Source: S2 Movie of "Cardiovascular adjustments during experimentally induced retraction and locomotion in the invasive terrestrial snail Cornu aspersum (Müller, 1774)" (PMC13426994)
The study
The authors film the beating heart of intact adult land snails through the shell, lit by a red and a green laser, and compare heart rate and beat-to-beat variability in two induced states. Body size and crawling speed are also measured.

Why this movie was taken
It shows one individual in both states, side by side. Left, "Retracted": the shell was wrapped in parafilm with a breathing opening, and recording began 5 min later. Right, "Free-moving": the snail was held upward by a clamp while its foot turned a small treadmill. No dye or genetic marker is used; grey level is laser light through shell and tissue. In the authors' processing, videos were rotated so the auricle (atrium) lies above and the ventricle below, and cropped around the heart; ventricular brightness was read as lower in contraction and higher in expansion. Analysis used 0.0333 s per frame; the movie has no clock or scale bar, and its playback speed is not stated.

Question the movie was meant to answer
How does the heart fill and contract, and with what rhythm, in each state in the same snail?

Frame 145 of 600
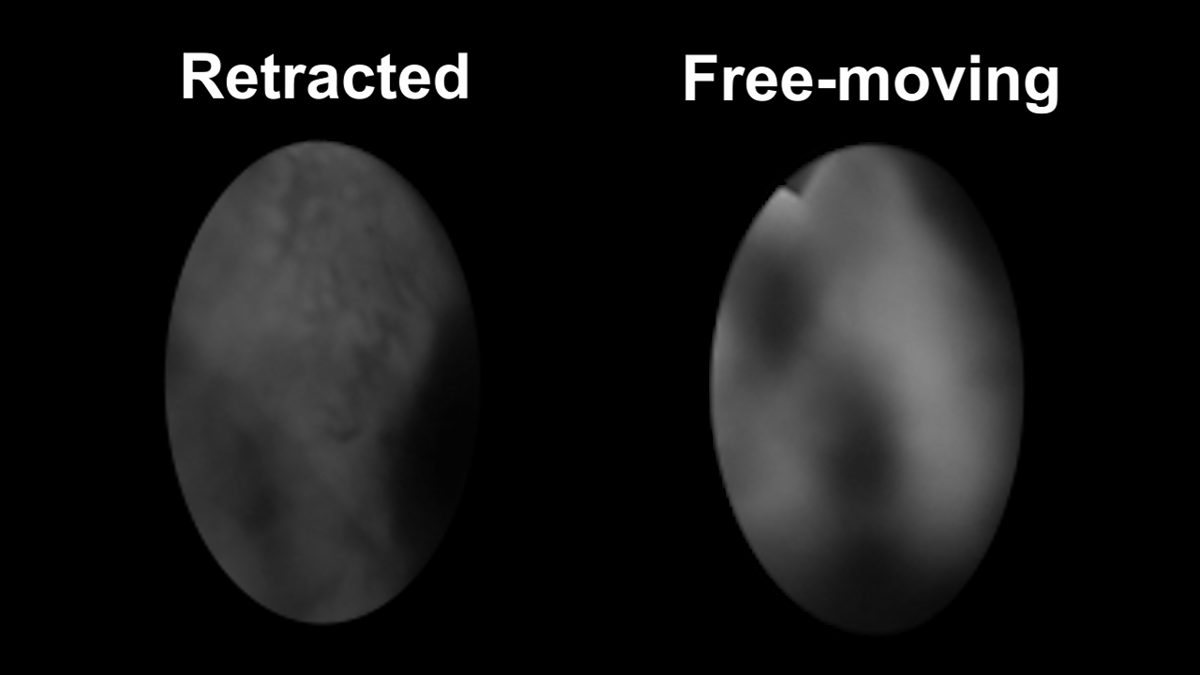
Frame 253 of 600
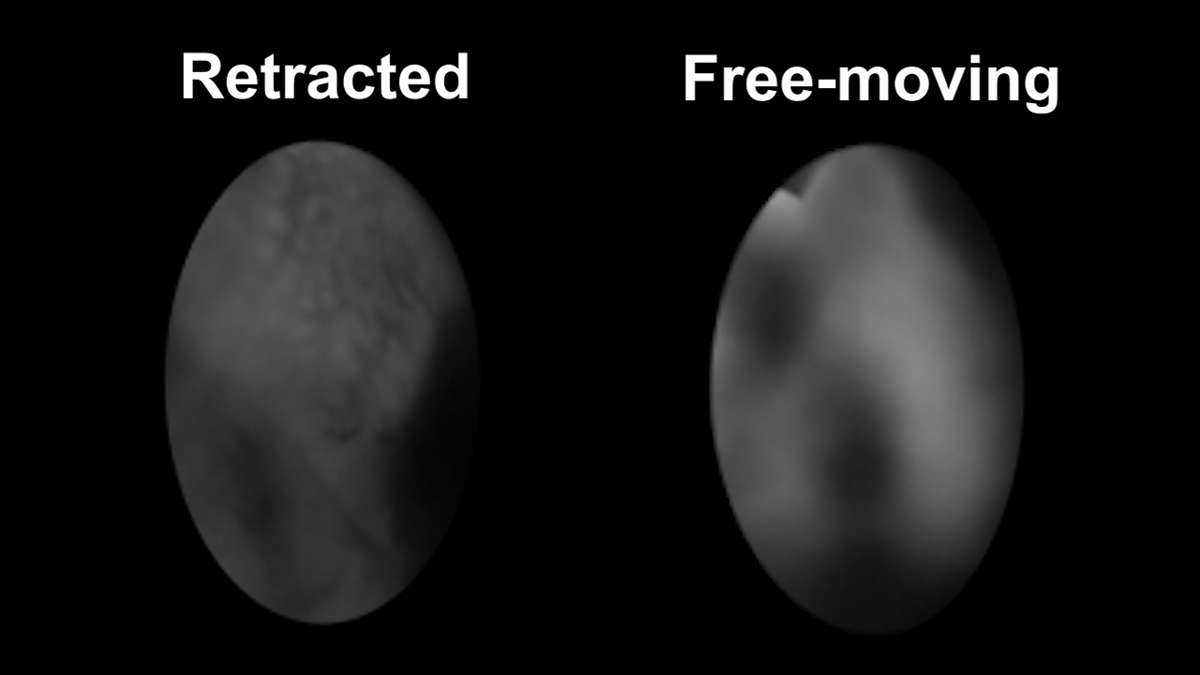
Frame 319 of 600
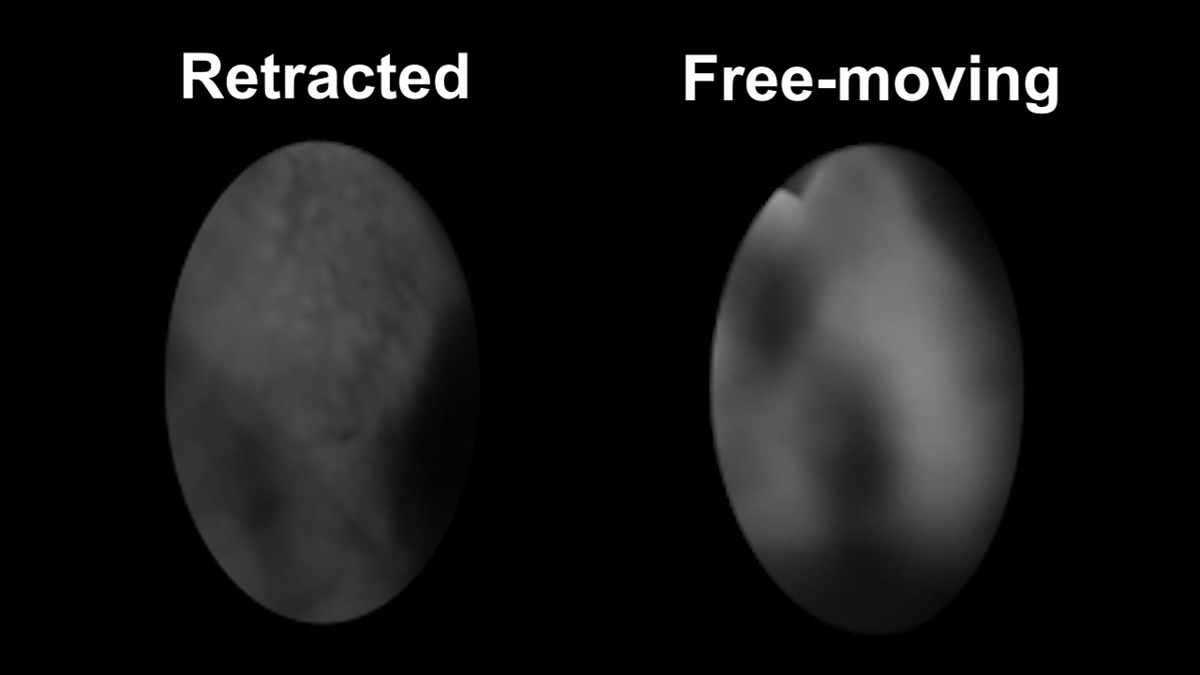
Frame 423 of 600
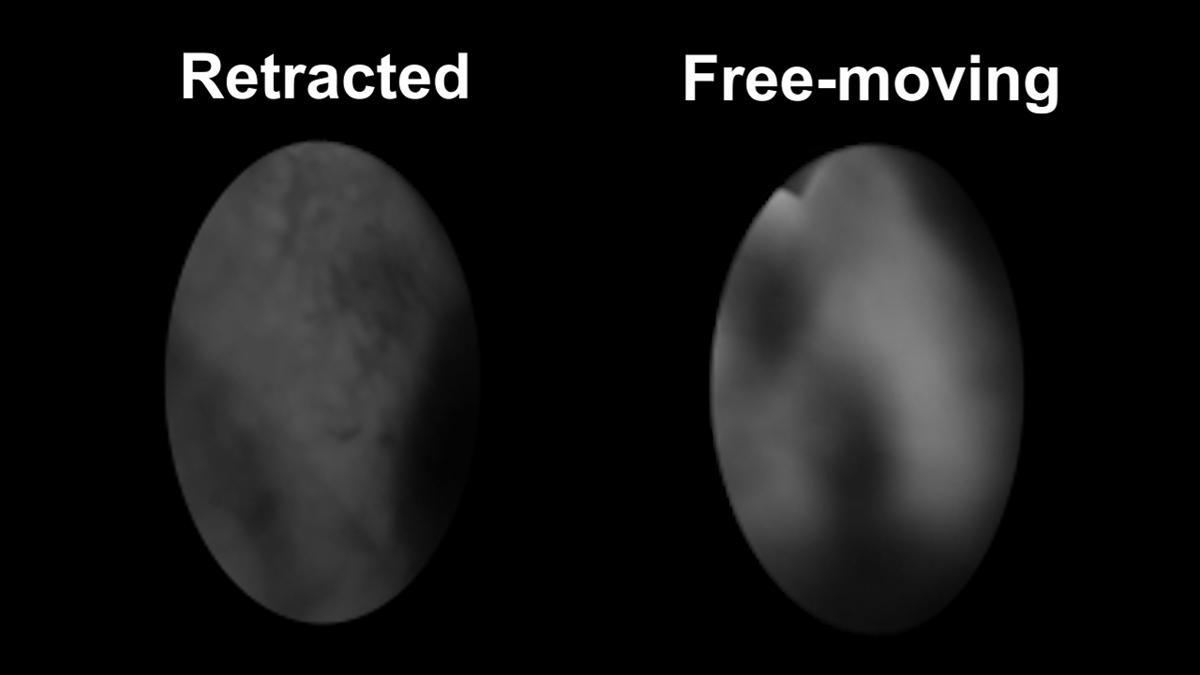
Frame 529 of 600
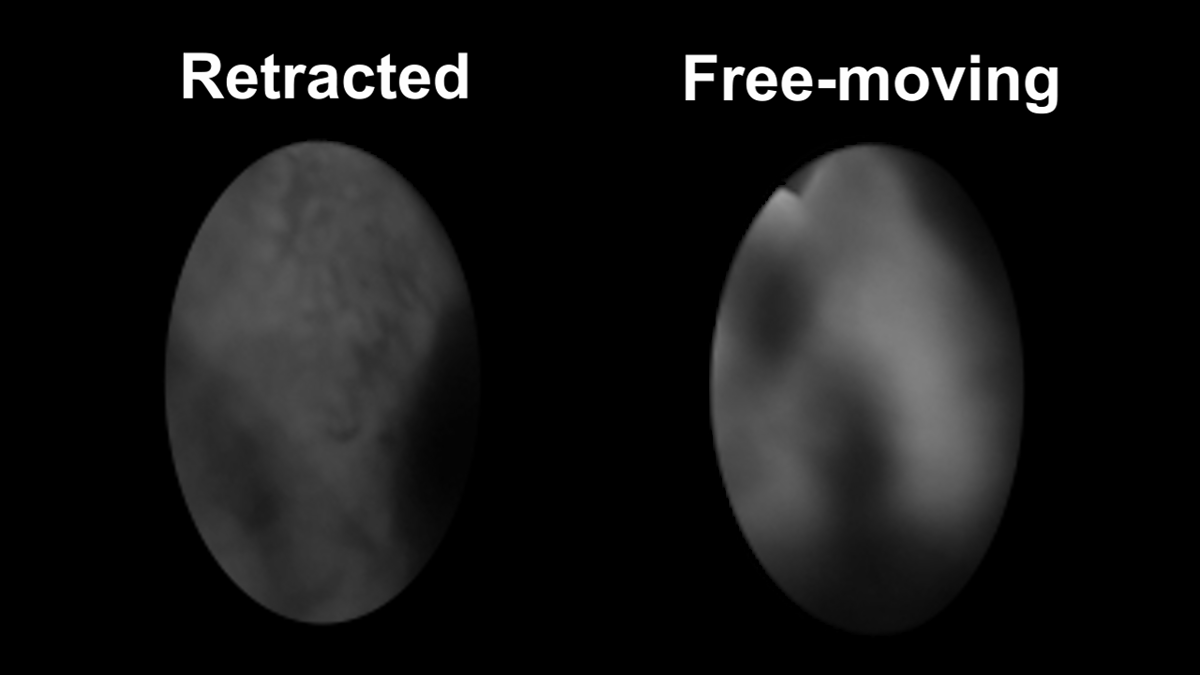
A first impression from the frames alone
A ventricle-only count could double the retracted rate and create false beat-to-beat variability. The ventricle dims twice per auricular cycle. By the notes' timings the large dimming starts near 113, 272, 424 and 592 and the small one near 63, 225, 377 and 539, so dimming intervals alternate between about 50 and 105-115 frames. Auricular intervals vary by only several percent. If a peak detector on ventricular brightness accepts both dimmings, successive-difference variability would mostly reflect the alternation, and the rate would be about 22 instead of 11 per minute at matching frame rates. Whether the authors' detector does this is unknown.

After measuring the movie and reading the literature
One snail's heartbeat count depends on the chamber
In one retracted snail the ventricle dims twice for every discharge of the upper chamber, and the paper's own plot marks both dips as beats, giving about 22 beats per minute instead of 11; whether the second dip is a separate heartbeat is likely but not proven.

No chamber pressure or electrical recording exists for this snail, and its raw data row was not available, so what follows rests on brightness in one 20 s clip of one animal.

In that retracted snail the lower chamber dims twice for every discharge of the upper one: eight dimmings, four discharges. Onsets alternate about 51 and 101-112 frames apart, with complete peaks at least 17 times the frame noise. The auricle empties at 106, 265, 417 and 583, about 11.3 per minute. Scoring both chambers gives equal counts in the other retracted snail (8 and 8) and in the same snail when moving (17 and 17), and near-equal counts in the other moving snail (14-15 each), so the method does not create doubles. The first reader's timings are correct.

The reader did not know whether the authors' detector takes both dimmings. In this clip it does. Figure 3C is the same recording: seven of seven marked valleys match mine, and each small step has its own marks. That scoring gives 22.6 per minute with an SD of 670-870 ms; the auricle gives 11.3 with 233 ms over three intervals. pNN100 is 100% either way, so that measure is not inflated here. No retracted rate near 11 is plotted. The paper calls the pattern incomplete systole or diastole in one individual and never scores the auricle.

The word 'false' is not established. Both dimmings fall at similar peak speeds, both move the readable parts of the chamber edge down from the plateau, and their end-points resemble each other more than the plateau. I infer two contractions, the first incomplete, with the auricle discharging only after the second. Against this, the first fall is larger in size, the two differ in spatial pattern, several edge bands are unreadable, and in one column grouping the first dimming leaves the edge short in two of three pairs.

The main rival is one heartbeat with a two-humped trace. Mussel recordings checked by MRI show this, and earlier workers guarded against double counting for that reason. I leave it at about 0.3; then the doubling would indeed be false.

For the paper the effect is small: one snail in twenty. Scoring by auricle would lower the retracted mean by about 0.6 per minute (inference), widening the reported difference; group variability differences were not significant with all snails included. What remains new is a case of a known counting hazard, and a possible 2:1 rhythm in one animal.

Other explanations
1) One heartbeat with a two-humped optical trace (filling peak, then start of contraction), as in Mytilus with MRI (PMC5155536). For: same order of peaks, same separation at low rate, unequal spatial patterns, larger first fall. Against: the auricular region refills during the first fall (auricular box +9.5 grey levels), as expected in contraction, and the edge then returns without an auricular discharge. About 0.3; if true, the doubling is false, as the reader said.
2) Passive displacement by auricular filling. Against: onset within a few frames, auricular box rises only about 1.2 grey levels. Below 0.05. 
3) A weak auricular beat before each second contraction. For: dips of 0.6-0.85 at 229, 382, 544, 3 of 3. Against: they follow the onset of ventricular dimming, bring no filling and are 5-7% of the main discharge. Below 0.1; it would be a form of the best reading.
4) Drift or repeated frames: excluded.

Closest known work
PMC5155536 (opened): Mytilus optical heartbeat with MRI. Same: two peaks per cycle, wider apart at low rate, rate must use one peak type, earlier workers inverted the signal 'to avoid counting error of the heart rate caused by double peaks'. Differs: bivalve, two peaks are one beat by MRI, no retraction, no beat-interval statistics.
PMC11182504 (opened): misclassified human ECG beats inflate variability.
Left as new: only that in one retracted land snail the published scoring gives twice the auricular rate, and the likely, unproven 2:1 ventricle-to-auricle rhythm. Older Helix and Achatina work cited by the source was not read and may describe it.

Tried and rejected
Whole-heart brightness hides the small step. Full-range edge tracking fails during filling; restricted rows work in only some column bands. Low-prominence detection marks spurious valleys in the S1 pause; prominence 3 gives 8 of 8. Placing this snail in Fig 2C failed: no retracted dot lies at about 5-10 x100 ms although its 20 s SD is 670-870 ms, so its 80 s SD is either the outlier near 10.4 or below 5; this leaves it open how steady the alternation is beyond the clip. Searches gave nothing on snail chamber coordination. My first draft overstated the edge match ('same row') and had not scored both chambers in the free-moving panels; both corrected with a check.

